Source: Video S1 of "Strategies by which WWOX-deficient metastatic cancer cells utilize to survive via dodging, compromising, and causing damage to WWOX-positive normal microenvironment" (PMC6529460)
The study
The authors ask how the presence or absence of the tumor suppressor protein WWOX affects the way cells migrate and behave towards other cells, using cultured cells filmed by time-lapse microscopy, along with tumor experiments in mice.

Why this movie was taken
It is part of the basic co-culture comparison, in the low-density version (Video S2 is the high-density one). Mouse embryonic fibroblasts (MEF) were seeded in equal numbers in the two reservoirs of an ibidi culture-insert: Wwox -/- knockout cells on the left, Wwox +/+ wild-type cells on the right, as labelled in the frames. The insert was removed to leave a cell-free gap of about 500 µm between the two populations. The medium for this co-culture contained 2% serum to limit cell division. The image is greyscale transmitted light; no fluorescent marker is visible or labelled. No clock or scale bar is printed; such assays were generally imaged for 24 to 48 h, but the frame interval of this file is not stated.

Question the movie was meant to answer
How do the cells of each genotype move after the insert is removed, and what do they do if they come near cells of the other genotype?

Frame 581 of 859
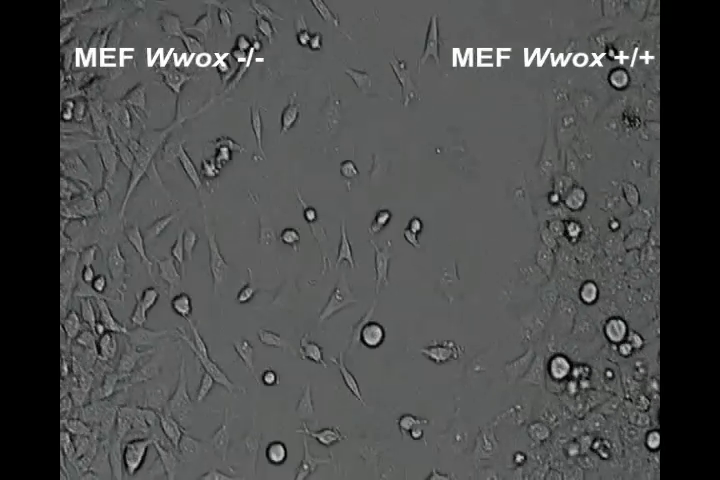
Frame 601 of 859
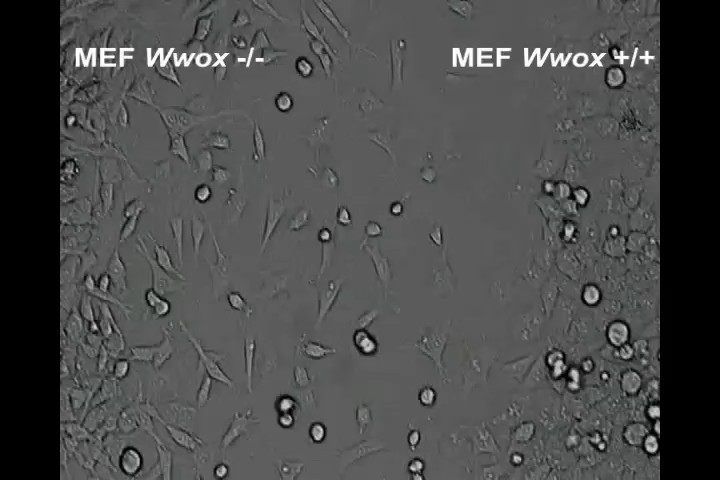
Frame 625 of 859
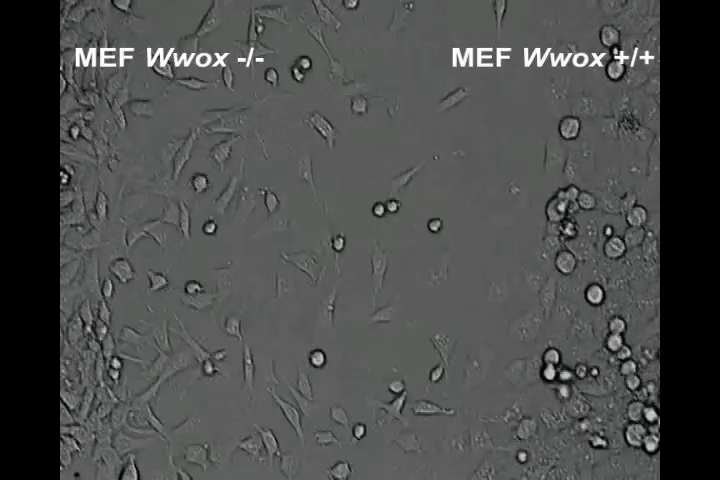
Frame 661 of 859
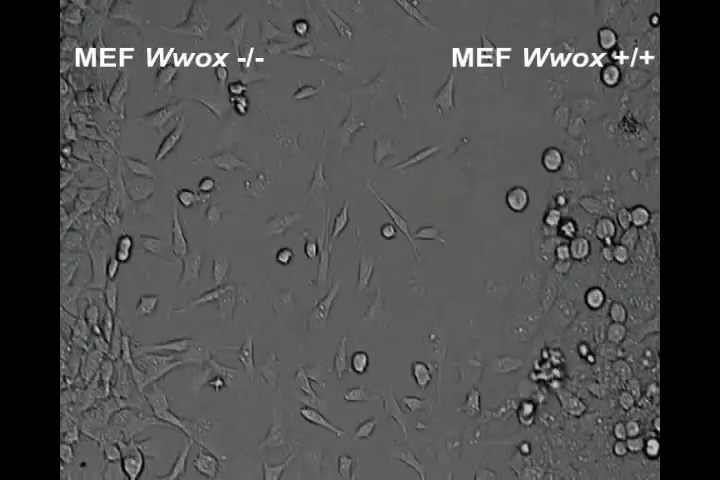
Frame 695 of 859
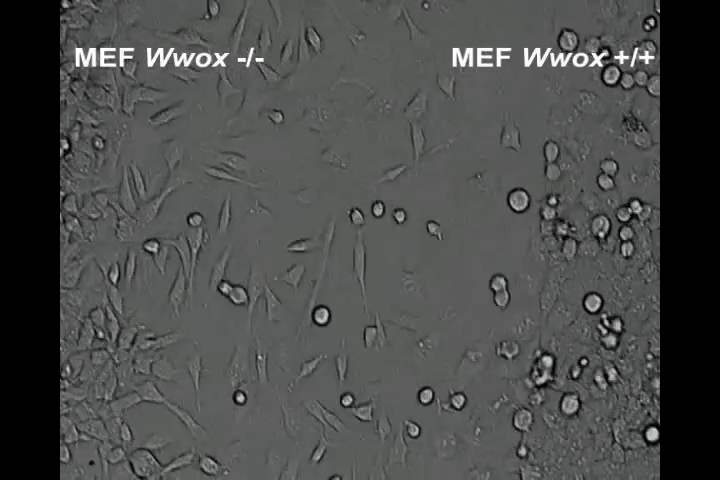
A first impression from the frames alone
A slow mitosis is followed by near-synchronous death of both daughters. Seen: a large wild-type cell is round by frame 562 but not at 537, shows a central bar at 581-601, elongates at 611 and is two bodies by 625. Both bodies stay together, become ragged at 684, and are bright and lobed at 695-708. The mother was round for about 50 frames (roughly 10 exposures), against about four in ordinary divisions here. The notes recorded the bar, the split and the deaths but did not link the slow mitosis to the sisters' fate. Known: in other cells, prolonged mitosis can commit daughters to arrest or death through a p53-dependent timer. Inference: these sisters may have inherited damage or a mitotic-delay memory. Nearby debris or crowding could also have killed them.

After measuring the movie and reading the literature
Slow cell division, then both sisters die
One wild-type mouse fibroblast took about two hours to divide instead of about fifty minutes, and both daughters died within about 20 minutes of each other some two hours later, but other slow divisions filmed gave surviving daughters, so no cause is shown.

First, what is missing: a causal link between slow mitosis and sister death needs blind tracking of many divisions plus chromosome, p53 and caspase labels. The file allows none of the labels, and the small comparison I could make did not support a rule.

The event itself is real, in one cell. Using the 165 distinct exposures, whose 10-min spacing agrees with Fig. S3, a wild-type cell rounds at frame 551, shows a metaphase plate from 571 to 605 and is two bodies at 615: 12 exposures, about two hours. The daughters stay together and start to spread. The upper roughens at 681, the lower at 685-691, and both are lobed corpses by 695, a little over two hours after the split and 10-20 min apart. Texture falls then more than doubles; in four control pairs it falls and stays low, with a small late rise in one.

The mitosis was slow: 15 other two-way divisions on the right side took 3-9 exposures, median 5. But slow mitosis did not reliably predict death. Of five mitoses of 8 or more exposures in S1, one ended in paired death. H2, about as long and split in three, gave products still intact more than ten exposures later; I and BB gave surviving daughters, and H probably did. Conversely, P divided in 7 exposures and lost one product while the sister spread. A sick neighbour, P1, stayed round for at least 13 exposures and split into two irregular pieces; it shows no plate and is not counted.

In S11, wild type facing wild type, an 8-frame three-way division was followed by collapse of its products, but another 8-frame mitosis gave blebbing daughters that re-spread. So abnormal division and death can occur without knockout cells, though the exact event was not repeated.

My preferred reading is a faulty, delayed division harming both daughters (about 40%). Background co-culture death striking a pair (about 30%) and prior damage (about 18%) remain open, and a p53-53BP1-USP28 timer is least supported (about 10%): in RPE1 it causes arrest.

Figs 3, 6, S3, S8 and S9 and the passages read do not report mitotic timing or sister fate. The nearest paper opened links mitotic delay to p53-dependent apoptosis in mouse progenitors. What remains new is one spontaneous example in a wild-type fibroblast, of low interest.

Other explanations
1. General or knockout-induced wild-type death that struck both sisters (about 30%). For: wild-type apoptosis is reported in co-culture (Fig. 6); deaths are common nearby; sisters share state and place. Against: adjacent division C did not die in step. A background death rate was not measured, so chance pairing is not excluded.
2. Pre-existing damage that both slowed mitosis and killed the daughters (about 18%). For: P1 was blebbing before its long rounding and poor split. Against: the focal mother looked flat and normal until rounding. Not separable here.
3. p53/53BP1/USP28 timer (about 10%). For: about 120 min exceeds the about 100 min of acentrosomal RPE1 cells that arrest. Against: that outcome is G1 arrest; death here is within hours; p53 status of these cells not established; H2 was as long without prompt death.
4. Tracking or frame artefact (about 2%). Against: followed at every distinct exposure; adjacent third body traced to division B.

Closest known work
Nearest opened: PMC8456695 (passages): mitotic delay and p53-dependent apoptosis in augmin-deficient mouse neural progenitors. Same: mouse cells, delay linked to death. Differs: engineered defect, tissue-level, no sister pair compared in the passages read.
PMC4946878 (opened): RPE1 mitosis of about 100 instead of about 30 min gives p53-dependent G1 arrest through 53BP1/USP28. Differs: human cells, arrest.
Abstracts only: PMC11466822 (mitotic stopwatch review); PMC3208627 (tetraploid and multipolar mitoses in mouse and human cells); PMC6303304 (sister correlations under drug); PMC10613160 (WWOX loss and genome instability in MEF).
Left as new: only this one spontaneous, undrugged example in a wild-type fibroblast.

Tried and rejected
Duplicate-frame artefact, removed by using distinct exposures. Missing exposures at 10-frame gaps: none found across the two gaps covered by Fig. S3; the gap at 591-601 inside the focal mitosis could not be checked directly. Three-way focal division, rejected. Second S11 death case, withdrawn. A further S11 case, round about 5 frames with blebbing products beside debris, is unclear. Automatic S11 tracking fragmented (7,432 tracks) and was not used. Diameter as evidence of polyploidy, not used. No statistics: cells chosen by eye, unblinded, unequal follow-up.

